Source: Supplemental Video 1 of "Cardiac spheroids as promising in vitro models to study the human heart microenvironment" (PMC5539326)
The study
The authors co-culture human heart cell types in hanging drops to make three-dimensional spheroids, compare them with human heart tissue, and use them to test the toxicity of the anti-cancer drug doxorubicin.

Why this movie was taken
It is part of the basic description of spheroids made from iPSC-derived cells (iCSs), filmed after they have formed. Each is set up with 6000 iPSC-derived cardiomyocytes, 3000 human coronary artery endothelial cells and 3000 iPSC-derived cardiac fibroblasts in a 40 µl hanging drop. One spheroid is shown in a single panel. The view appears to be transmitted light, as in the related bright-field figure, with no fluorescent marker, so the cell types cannot be told apart by colour. No drug treatment is mentioned. Culture age, frame interval and scale are not given; there is no clock or scale bar.

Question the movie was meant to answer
Does the spheroid, or any part of it, move or change shape during the recording, and if so, with what pattern in space and time?

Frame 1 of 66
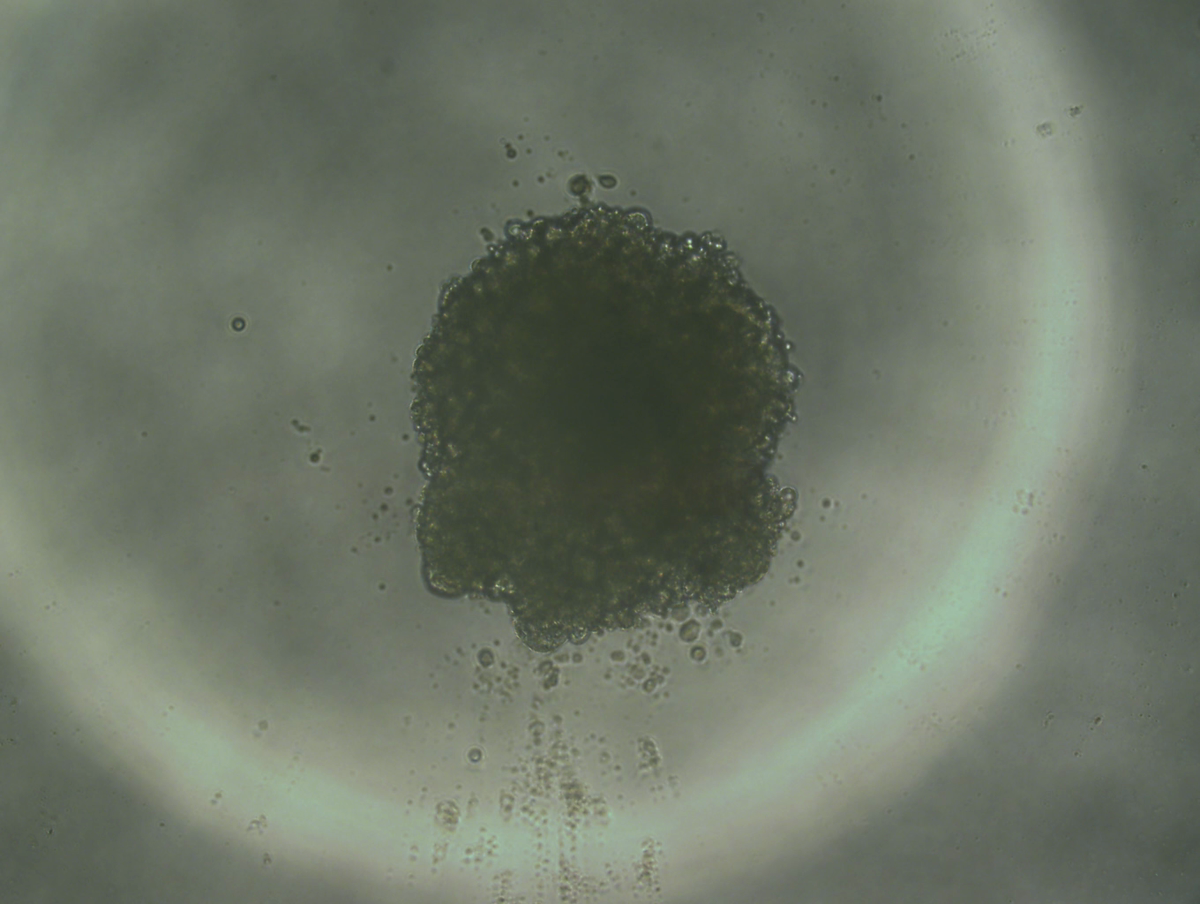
Three human cell types have assembled here into a small piece of heart-like tissue. In a hanging drop, gravity gathers the cells at the bottom, where cadherin adhesion and cortical tension normally pull them into a compact mass. Fibroblasts supply matrix, endothelial cells can form vessel-like networks, and the cardiomyocytes provide contractile force. iPSC-derived cardiomyocytes are typically immature and often fire without external pacing. Each action potential lets in calcium, which triggers further release from the sarcoplasmic reticulum and shortens the sarcomeres. Gap junctions can spread the excitation from cell to cell, so the recording tests whether this tissue moves rhythmically, and whether it does so as one unit or in separate regions.

The cells now form a cohesive aggregate, so thick at its centre that little light passes through. Individual rounded cells can be made out only at the knobbly rim. One end is smoothly domed while the other is lobed and notched, which probably reflects uneven compaction or smaller clusters that have not fully merged. Rounded cells and fragments lie loose beside the lobed end, probably unincorporated, shed or dying cells. Without a label, I cannot assign any of them a cell type. A single frame also cannot distinguish a relaxed spheroid from a contracting one.

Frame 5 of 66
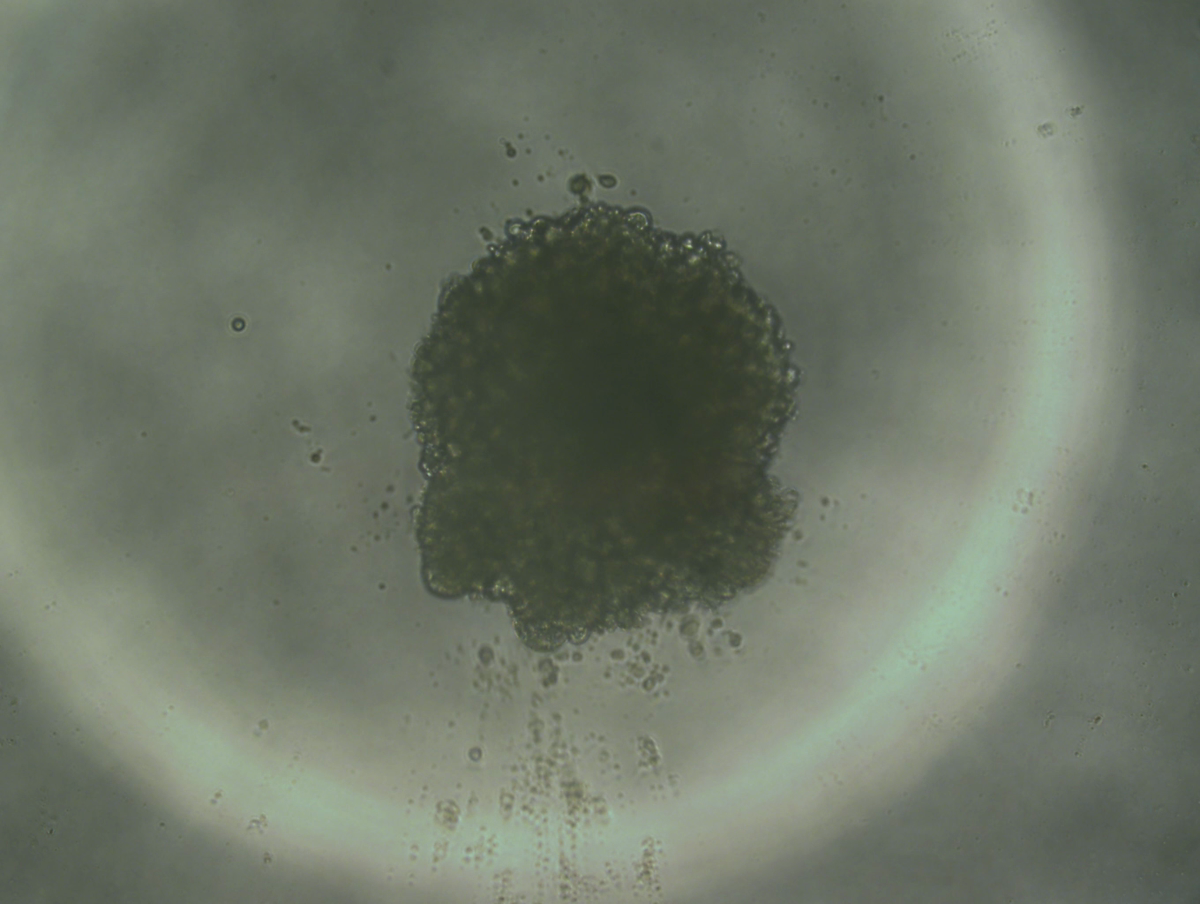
The spheroid has begun a fast movement, most likely a twitch driven by its cardiomyocytes. The tissue held still through frame 4. By frame 5 the lobe beyond the notch had shifted outward, and its rim cells smeared into streaks, so they were travelling during the exposure itself. The opposite flank is blurred and slightly further out as well, so both sides set off within the same exposure. Such an abrupt start after stillness fits excitation-triggered sarcomere shortening far better than migration or compaction. A jolt to the drop is unlikely, because the two flanks move in opposite directions and an isolated free cell stays put.

Many loose cells near the tissue also move, those along the lobe outward with it and larger ones beneath it toward the tissue, probably dragged by displaced fluid. The outward bulge need not mean that the rim cells lengthen: myocytes shortening deeper inside, or along another axis, could push the edge out in nearly incompressible tissue. One onset cannot yet show a rhythm.

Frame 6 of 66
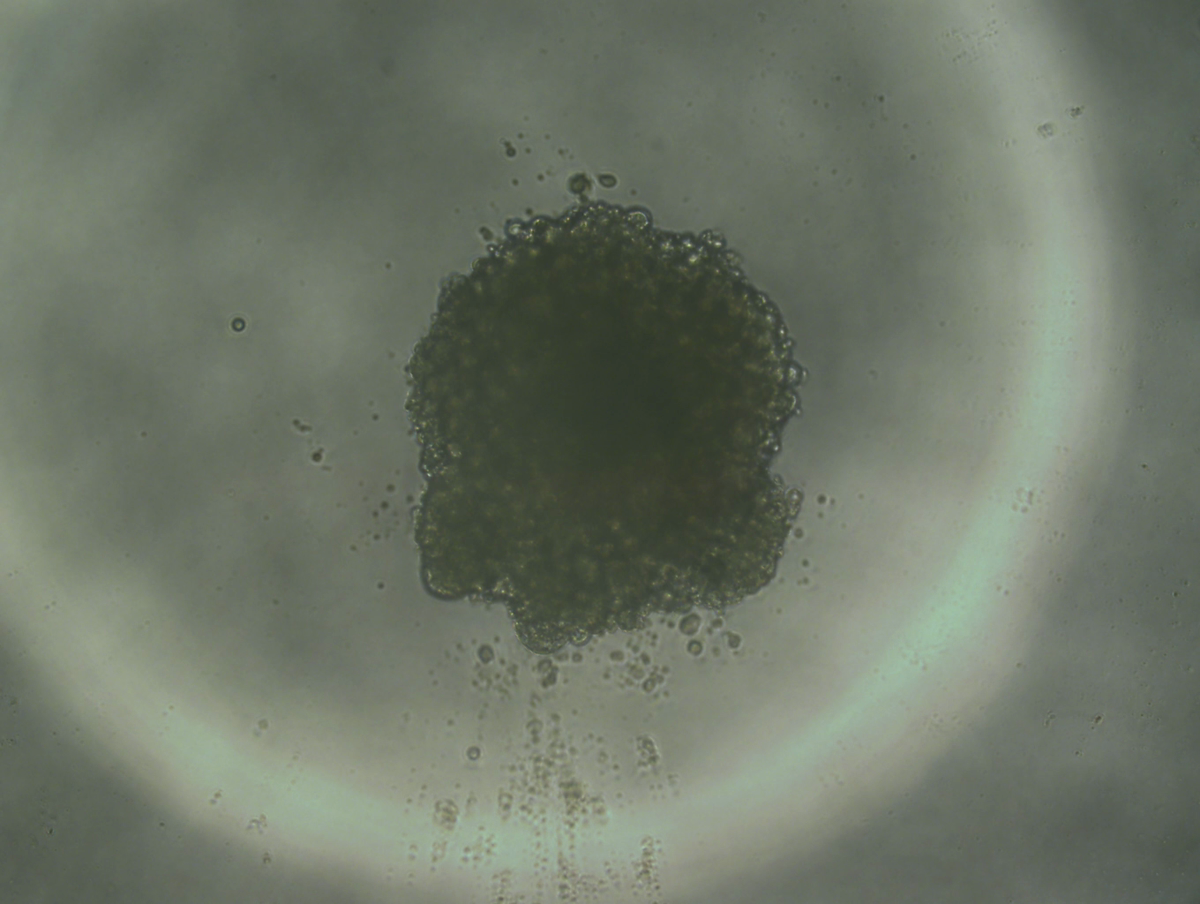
The twitch has spread the whole spheroid outward and now seems close to maximal displacement. The lobe has moved furthest, by about 2% of the spheroid's width. Both flanks of the main body lie further out by roughly two-thirds of that amount, and the domed end and the far tip have each edged outward by less. The spheroid has therefore widened by about 2% and lengthened by about 1%, so no axis in this view shortens. Since its volume should stay nearly constant, the cardiomyocytes are probably shortening it along the line of view, which this projection hides. The lobe's cells, smeared in frame 5, are sharply resolved again in their displaced position, so they have slowed or paused, as expected near peak shortening.

The lobe is not beating alone. Gap-junction coupling could recruit all sides within a frame, but one contracting core could also push passive tissue outward. Many loose cells beside the other flank and beneath the tissue shift toward the spheroid as its rim moves out, as if fluid were drawn in beneath it, whereas the isolated free cell stays put. These opposed movements argue against drift of the drop.

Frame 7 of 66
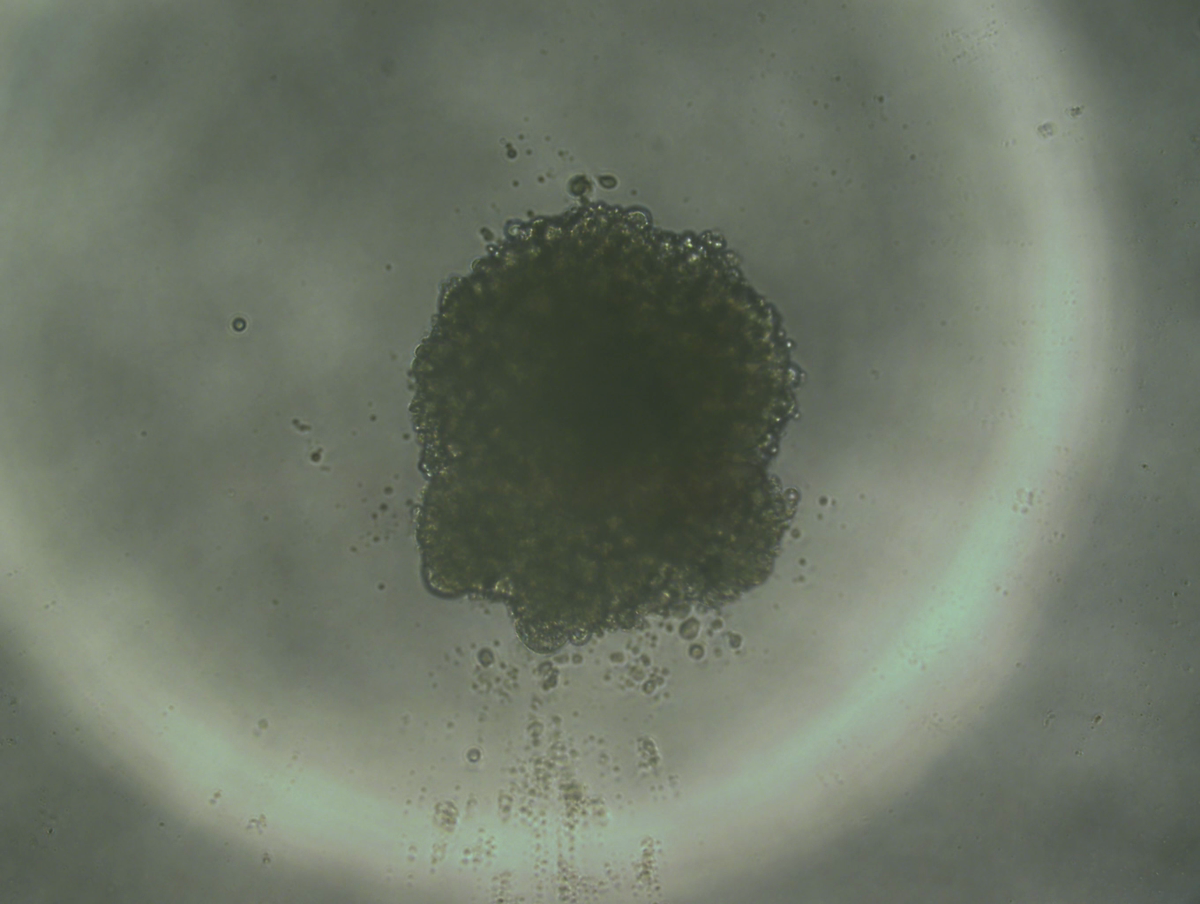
The spheroid has reversed its movement, and its sides are not returning at the same pace. The flank opposite the lobe has already drawn back about three-quarters of the way. The lobe beyond the notch is about half-way back, with its rim cells streaked again, so it is still moving fast. The domed end and the far tip keep most of their small outward displacement.

The simplest reading is relaxation: cardiomyocytes pump calcium back into the sarcoplasmic reticulum and out of the cell, cross-bridges detach, and stretched matrix and cytoskeleton recoil. Uneven timing could mean that myocytes relax earlier on one side, or that some regions recoil more stiffly. However, the lobe could instead be pulling inward actively, having first been stretched by earlier shortening elsewhere. Whether it stops at its resting position or goes past it should help separate these.

Nearby loose cells move in mixed directions: some beside the lobe follow it inward, while larger ones below it shift away. That fits local fluid flow and argues against a shift of the whole drop.

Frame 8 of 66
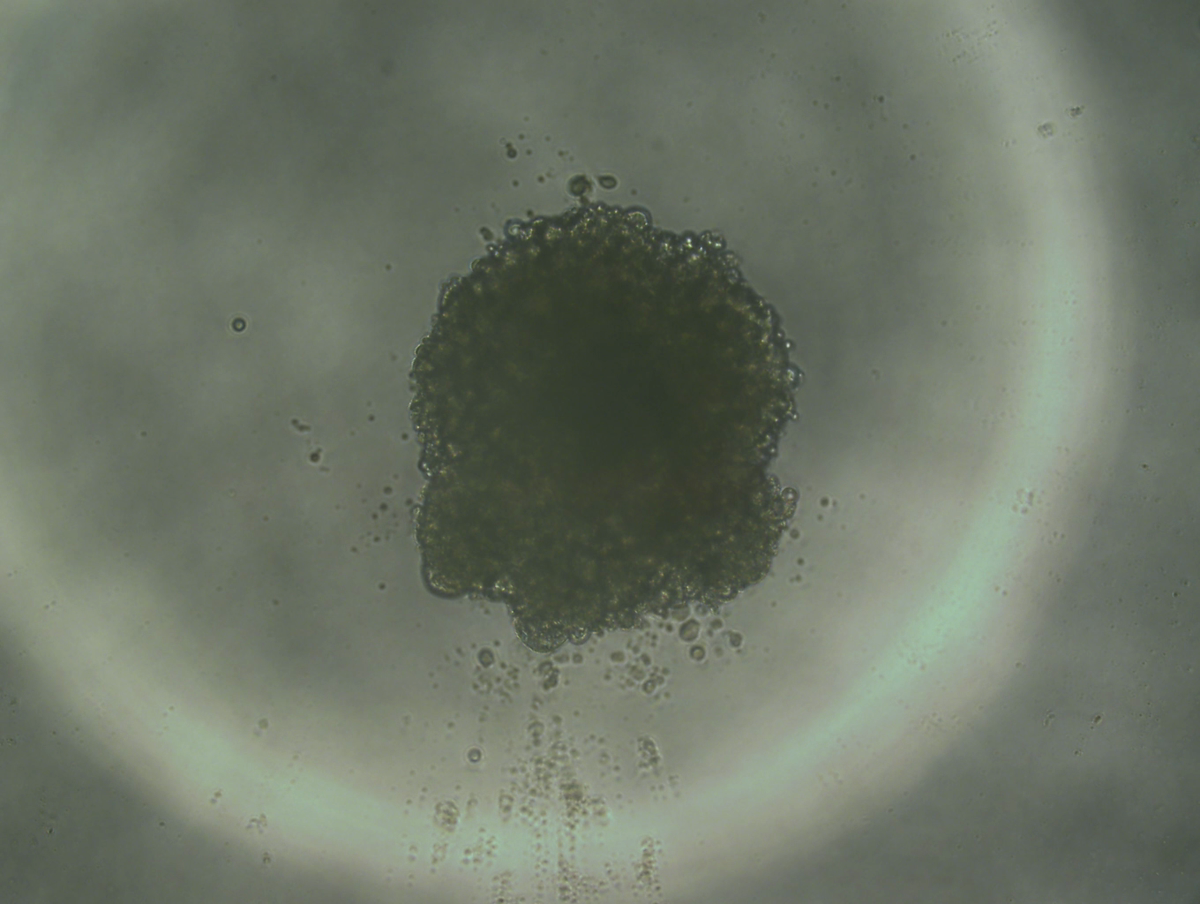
The spheroid is still drawing inward but slowing, so the fast return phase of the twitch is probably nearing its end. The lobe's outer and lower edges retreat further than in frame 7, while rim cells that were streaked are now resolved individually. The flank above the notch and the far tip draw in too, and the domed end follows more slowly. The opposite flank, which had done most of its return by frame 7, creeps only a little. The return is thus staggered around the tissue rather than left to the lobe. A decelerating return fits relaxation, as falling cytosolic calcium lets cross-bridges detach and elastic recoil runs down. The stagger could come from myocytes relaxing at different times or from regions that differ in stiffness. Active local shortening would also slow near its peak, so a stop here, or a rebound outward, would help separate these.

Small loose cells along the lobe's outer edge follow it inward, whereas larger ones beneath it shift slightly away. This again suggests local fluid flow or tethering, and shows that their motion cannot be read as contraction of their own.

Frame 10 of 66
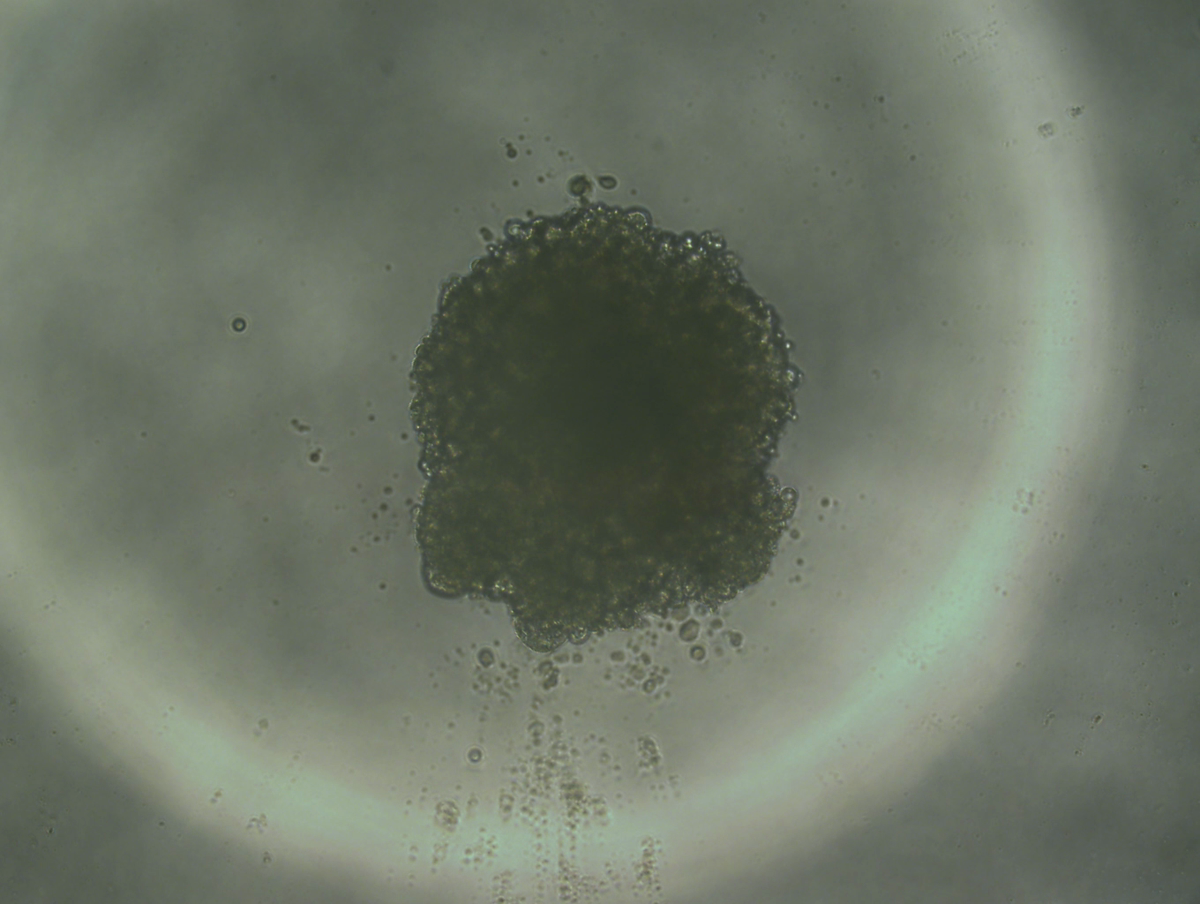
The twitch has nearly run out, and the spheroid is settling. From frame 8 to frame 10 the lobe's rim cells creep only slightly further inward and stay sharply resolved. The domed end and the flank above the notch creep in by a similar small amount, while the opposite flank holds almost still. The fast return has thus given way to a slow tail with no outward rebound so far. That favours relaxation: as the remaining calcium is cleared and the last cross-bridges detach, viscous tissue and matrix would creep toward their resting shape.

An active inward pull by the lobe should be followed by outward release, so its absence weakens that alternative. The lobe is now back to within about a tenth of its twitch displacement, whereas the flank above the notch still lies slightly further out than before the twitch. If the cardiomyocytes are now in diastole, the tissue should stay quiet until another excitation; only a second twitch would establish a rhythm.

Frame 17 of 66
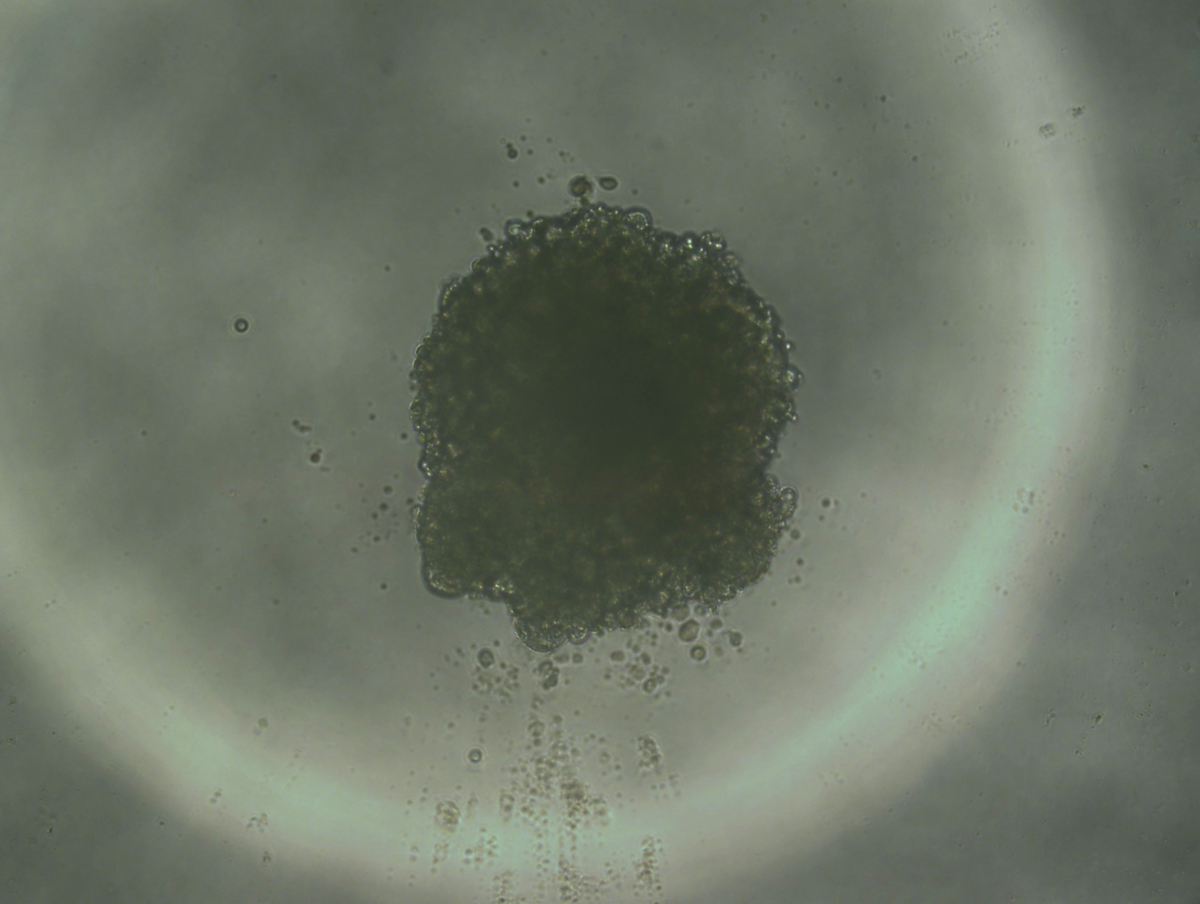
The spheroid is now mechanically quiet, as expected if its cardiomyocytes are in diastole. From frame 10 to frame 17 the outline holds its position apart from the last of the slow inward tail, which is faintest at the lobe and longest on the flank above the notch. That tail has almost died away by frame 17, without an outward rebound. This pause already outlasts the fast part of the twitch, so the movement was a discrete event rather than a continuing drift. It also makes relaxation more likely than an active inward pull by the lobe, since a pull would probably have been released by now.

Stillness need not mean electrical silence. Immature iPSC-derived cardiomyocytes lack much of the inward-rectifier potassium current that steadies the resting membrane of mature ventricular cells (PMC6990378), so they often depolarise slowly between beats, helped by pacemaker current and calcium cycling, none of which would be visible here. An isolated free cell drifts slightly while the spheroid stays put, consistent with residual fluid movement. With only one twitch seen, a rhythm remains unproven.

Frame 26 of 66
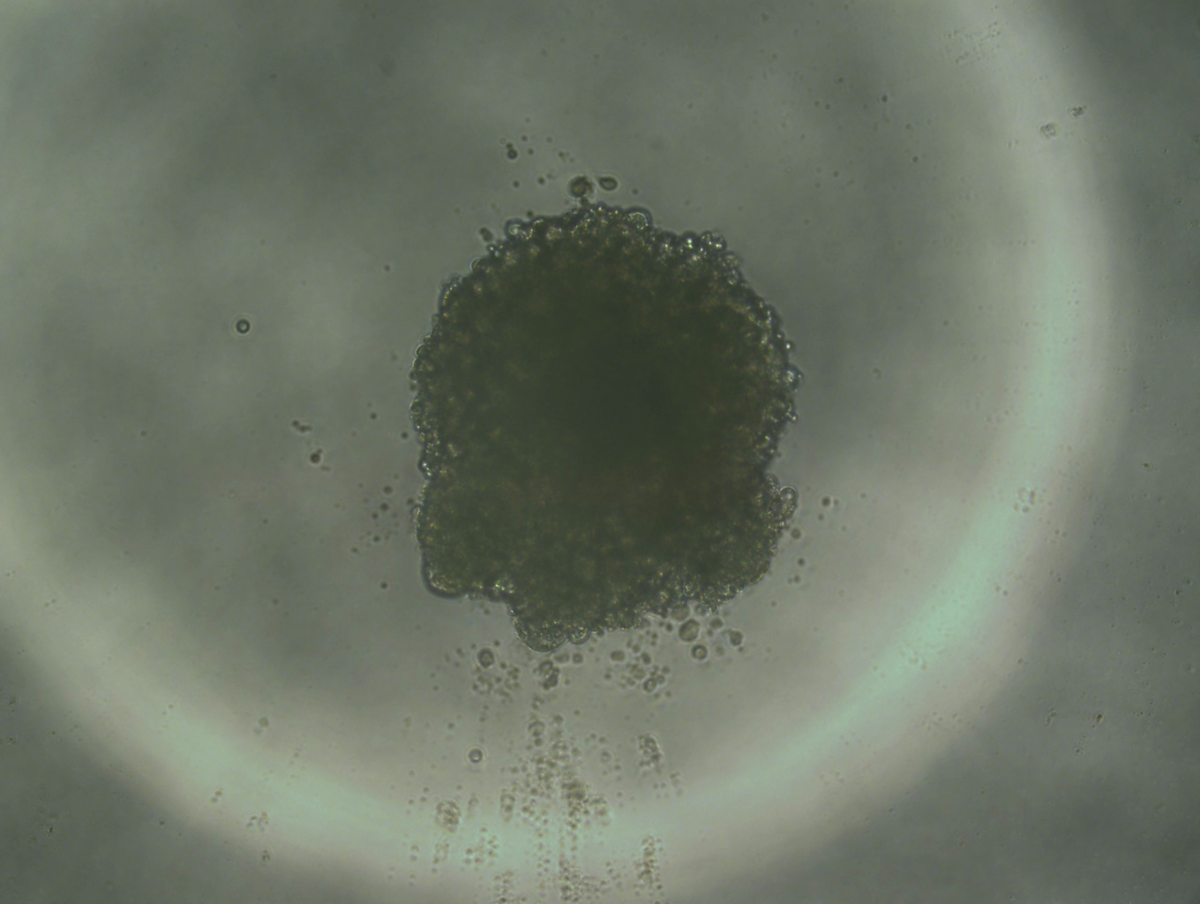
The spheroid stays at rest, so its cardiomyocytes are probably still in diastole. From frame 17 to frame 26 the lobe, notch, opposite flank and domed end hold their outlines, with no rim cells smearing as they did at the twitch. The pause is now several times longer than the fast out-and-back movement, so the tissue spends most of this stretch relaxed. No separate region twitches visibly in the meantime, which argues against uncoordinated beating of independent patches, although weak shortening in the opaque core or along the line of view could go unseen.

A few loose cells beside the lobe and the isolated free cell creep very slightly while the tissue edge stays fixed, so slow fluid movement probably carries them. A slow pacemaker may be building toward threshold, but the twitch could equally have been a single event; only its recurrence would tell.

